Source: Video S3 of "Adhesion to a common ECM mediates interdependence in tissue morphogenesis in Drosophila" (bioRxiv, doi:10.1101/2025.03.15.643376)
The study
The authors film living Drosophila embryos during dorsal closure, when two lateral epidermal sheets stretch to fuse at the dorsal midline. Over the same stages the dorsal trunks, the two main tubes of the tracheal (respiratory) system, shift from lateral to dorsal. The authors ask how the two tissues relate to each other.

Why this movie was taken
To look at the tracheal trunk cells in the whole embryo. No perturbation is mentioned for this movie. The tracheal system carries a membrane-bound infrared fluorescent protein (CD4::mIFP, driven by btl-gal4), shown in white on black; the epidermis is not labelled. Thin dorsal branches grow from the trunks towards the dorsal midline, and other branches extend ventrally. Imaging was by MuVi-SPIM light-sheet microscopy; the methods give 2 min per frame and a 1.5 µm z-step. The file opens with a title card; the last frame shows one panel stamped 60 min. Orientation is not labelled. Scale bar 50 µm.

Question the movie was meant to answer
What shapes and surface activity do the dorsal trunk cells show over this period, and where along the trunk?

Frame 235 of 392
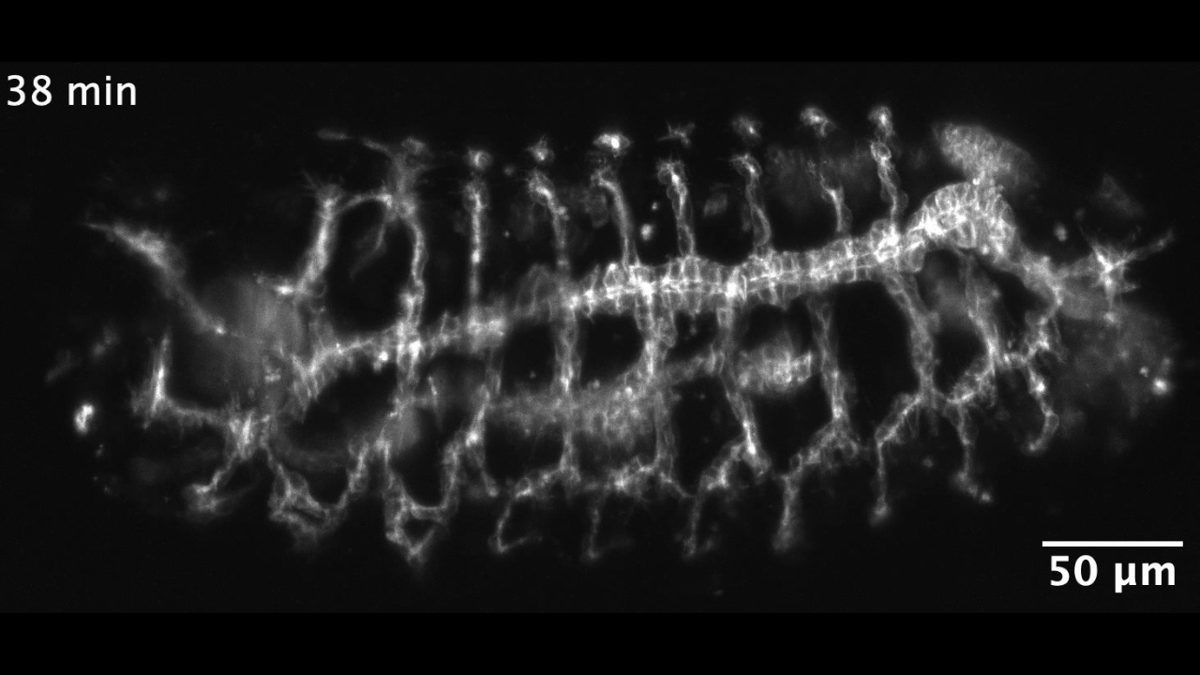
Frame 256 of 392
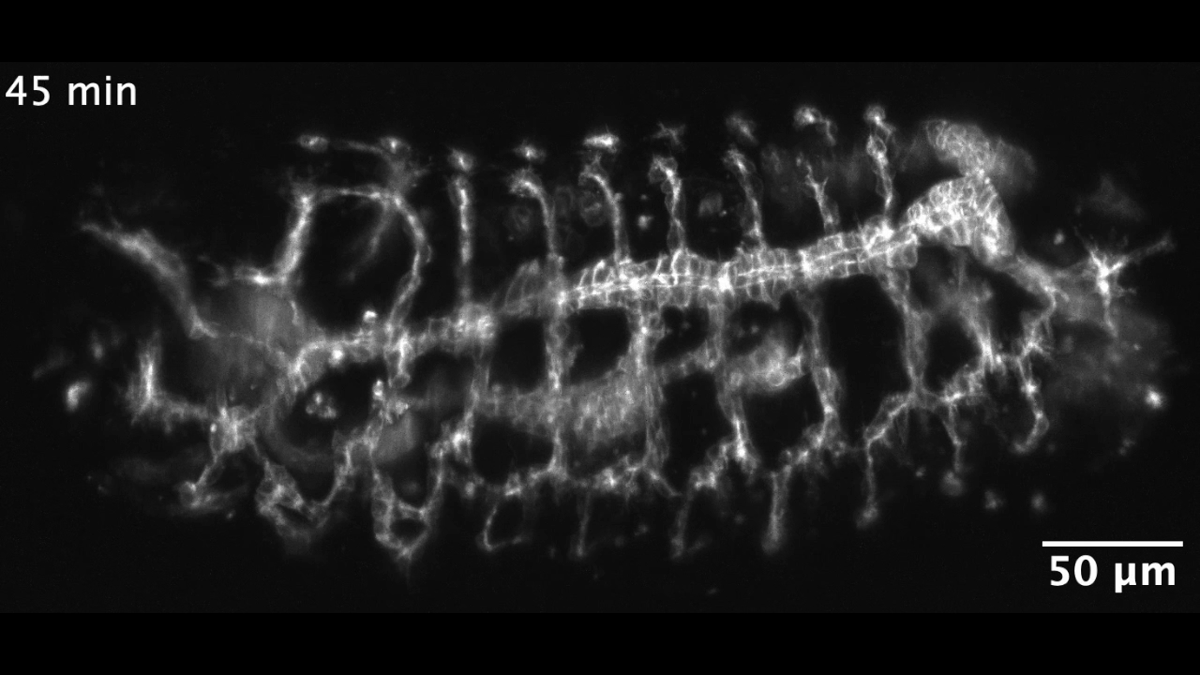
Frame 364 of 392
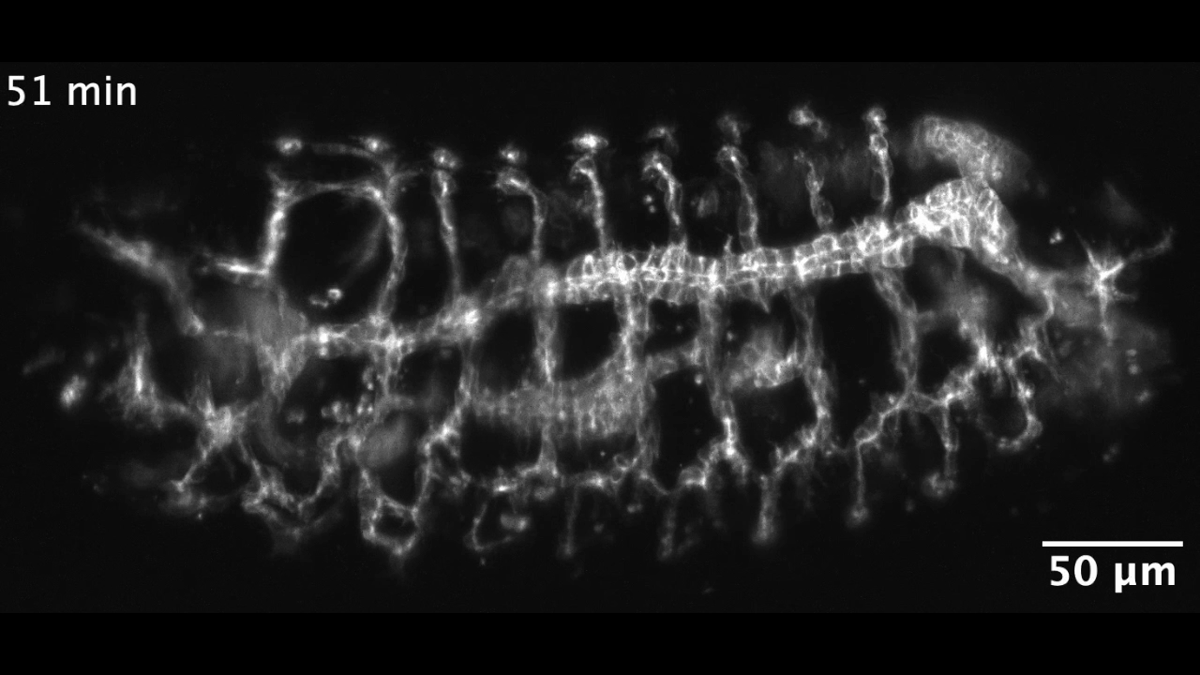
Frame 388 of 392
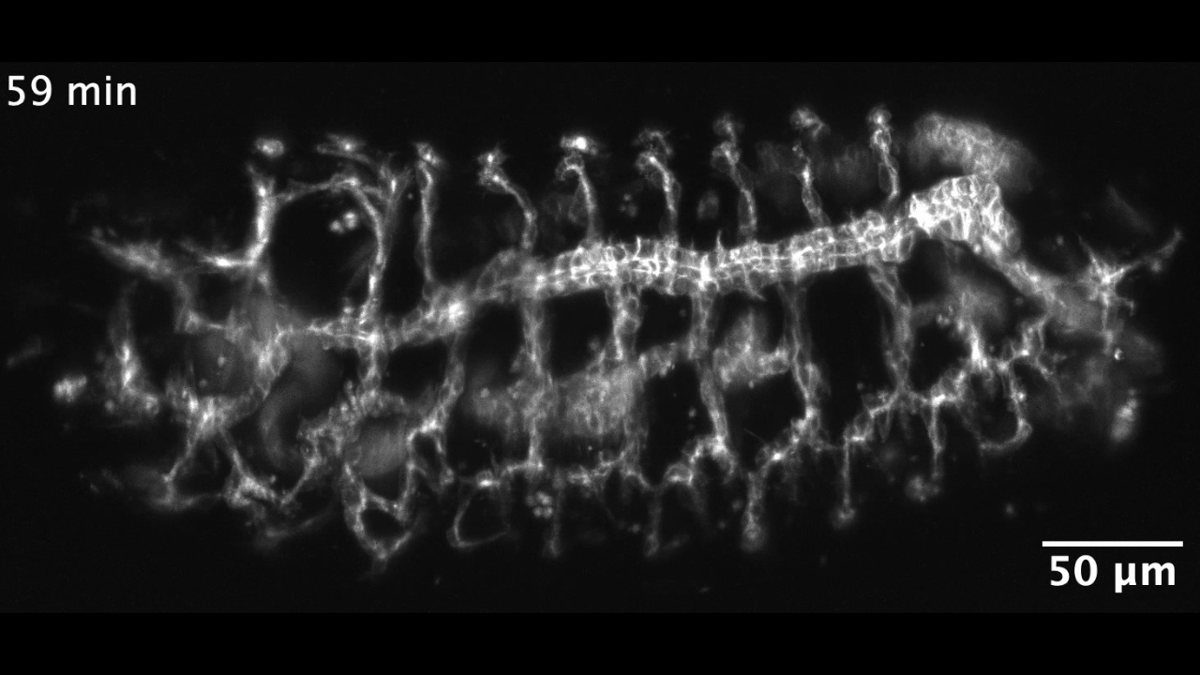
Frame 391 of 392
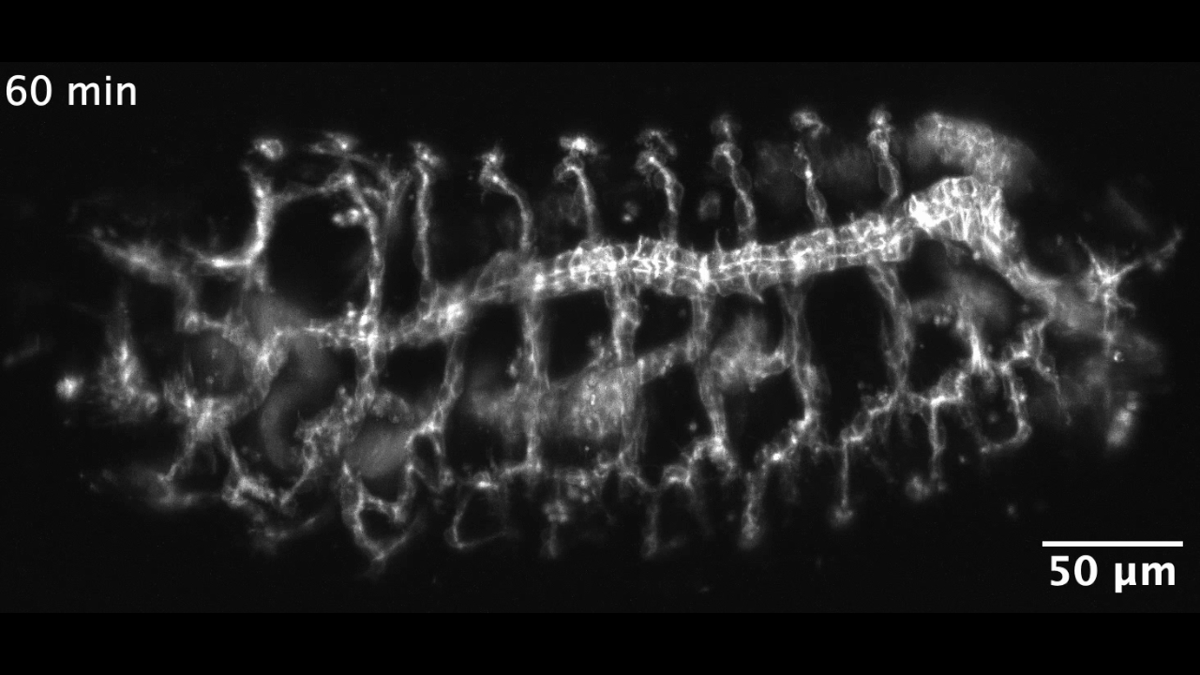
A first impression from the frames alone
One trunk segment carries a persistent ventral spike pointing away from the dorsal midline. Seen: a ventral corner, already pointed at 45 min, draws out by 46-50 min into a narrow spike that lasts to 60 min, while the same segment carries a dorsal spike. Inference: if protrusions serve only to follow the dorsal epidermis, a stable ventral one is unexpected. It could attach to muscle, visceral tissue or matrix, resist the dorsal shift, or be a retraction fibre left as the trunk moves up. The last idea predicts a tip that stays put while its base rises.

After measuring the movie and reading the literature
A breathing-tube cell trails a belly-side spike
In one fly embryo, one cell on the belly-facing side of the main breathing tube is drawn out into a spike about 3–4 µm long, whose tip stays nearly still in the picture while the tube moves towards the back.

What could not be tested comes first: whether the tip adheres, to what, and under what load. That needs 3D data, a muscle or matrix label and a laser cut. The count is one spike in one embryo.

The dorsal trunk of the fly trachea moves dorsally during dorsal closure, and the paper describes stable trunk protrusions towards the epidermis. The first reader noticed a spike on the ventral face. It is real. A blunt bulge at 21–30 min becomes a corner, then a narrow spike from 47–50 min, still there at 60 min. It lies in the same metamere as the most obvious dorsal spike, about 14 µm posterior. Because frames 271–363 are a frozen image, the claimed span holds about 16 real time points.

A retraction fibre predicts a tip that stays put while its base rises. From 29 to 55 min the lumen rises about 0.27 µm/min, the ventral outline 0.16 and the tip 0.02, the last not distinguishable from zero (rescaled to stamps). Tip-to-lumen distance grows from about 11 to 16 µm. Over the shorter 29–49 min window, tip and outline slopes overlap, though tip and lumen do not. Drift alone cannot explain this: trunk patches moved 16–18 px, two ventrolateral patches 11–12, the tip 8. Against it, a more anterior connective patch moved 24.5 px, so ventral tissue does not move as one. The apparent shortening after 55 min is not statistically supported.

The simplest reading is a trailing cell corner drawn out as the trunk leaves (about 50%). Moulding by unlabelled neighbours, an active protrusion, or a projection effect remain possible. The spike has no clear effect on the trunk: the nearby lumen patch rose 15.9 px against 18.2–18.5 px elsewhere, so a small drag is not excluded.

Repetition is weak. One of four sharp ventral bays has the spike and one a tiny nub. None of five other movies shows a clear case; only two resolve the edge. S4 has pointed corners without a spike; S6, a Dad embryo with obvious dorsal filopodia, has none ventrally.

The paper does not report it in the passages read. Figure 3A', from this movie, includes the pointed corner unmarked, and the model shows protrusions only towards the epidermis. The nearest opened paper is the journal version, PMC13260368; left as new is one ventral spike whose tip lags the trunk. Six searches found nothing specific. It is a modest single case of an ordinary kind of structure in moving tissue.

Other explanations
(1) Active ventral protrusion adhering to muscle, visceral mesoderm or matrix and resisting the shift. For: narrow, lasts over 10 min. Against: no clear tip advance while lengthening; the nearby lumen patch rose about as much as other trunk patches (15.9 vs 18.2–18.5 px; slightly less, so a small drag is not excluded). About 17%.
(2) Cell corner moulded between unlabelled rounded neighbours. For: concave dark bays on both sides; S4 has pointed ventral corners. Against: does not by itself give a thin tip. About 18%; can combine with trailing.
(3) Branch or other labelled object, or rotation, superimposed in projection. Against: arises from a trunk cell corner; does not follow the blob below it (blob 20 px dorsal, 44 anterior; tip 8 and 30). No 3D data exclude it. About 12%.
(4) Drift, display or splice artefact. Present in real frames on both sides of the freeze, and movement is differential. About 3%.

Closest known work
PMC13260368 (opened, passages; journal version of the source) is the nearest: same cells, stage and stable trunk protrusions, with laser-cut recoil. Different: directed to the epidermis. Left as new: one ventral spike whose tip lags the trunk. Not opened, search abstract openings only: PMC3174947, integrins and laminins for migration over visceral mesoderm, trachea included; no trunk spike mentioned. PMC6127725, muscle filopodia at tendon attachment. Retraction fibres in moving cells are established general knowledge. Six searches found no report of this spike.

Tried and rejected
First column-wise edge tracker jumped off the oblique spike; replaced by a connected-outline tracker with overlays checked. Serial copies: one small nub only. Repeats in S1, S2, S4, S6, S8: none clear. Tip following the gut-side blob: rejected. Late release at 55–60 min: withdrawn as a finding (slope intervals include zero, threshold-dependent). Script time axis of 1.11 min/frame was wrong; rates are rescaled to the stamps.

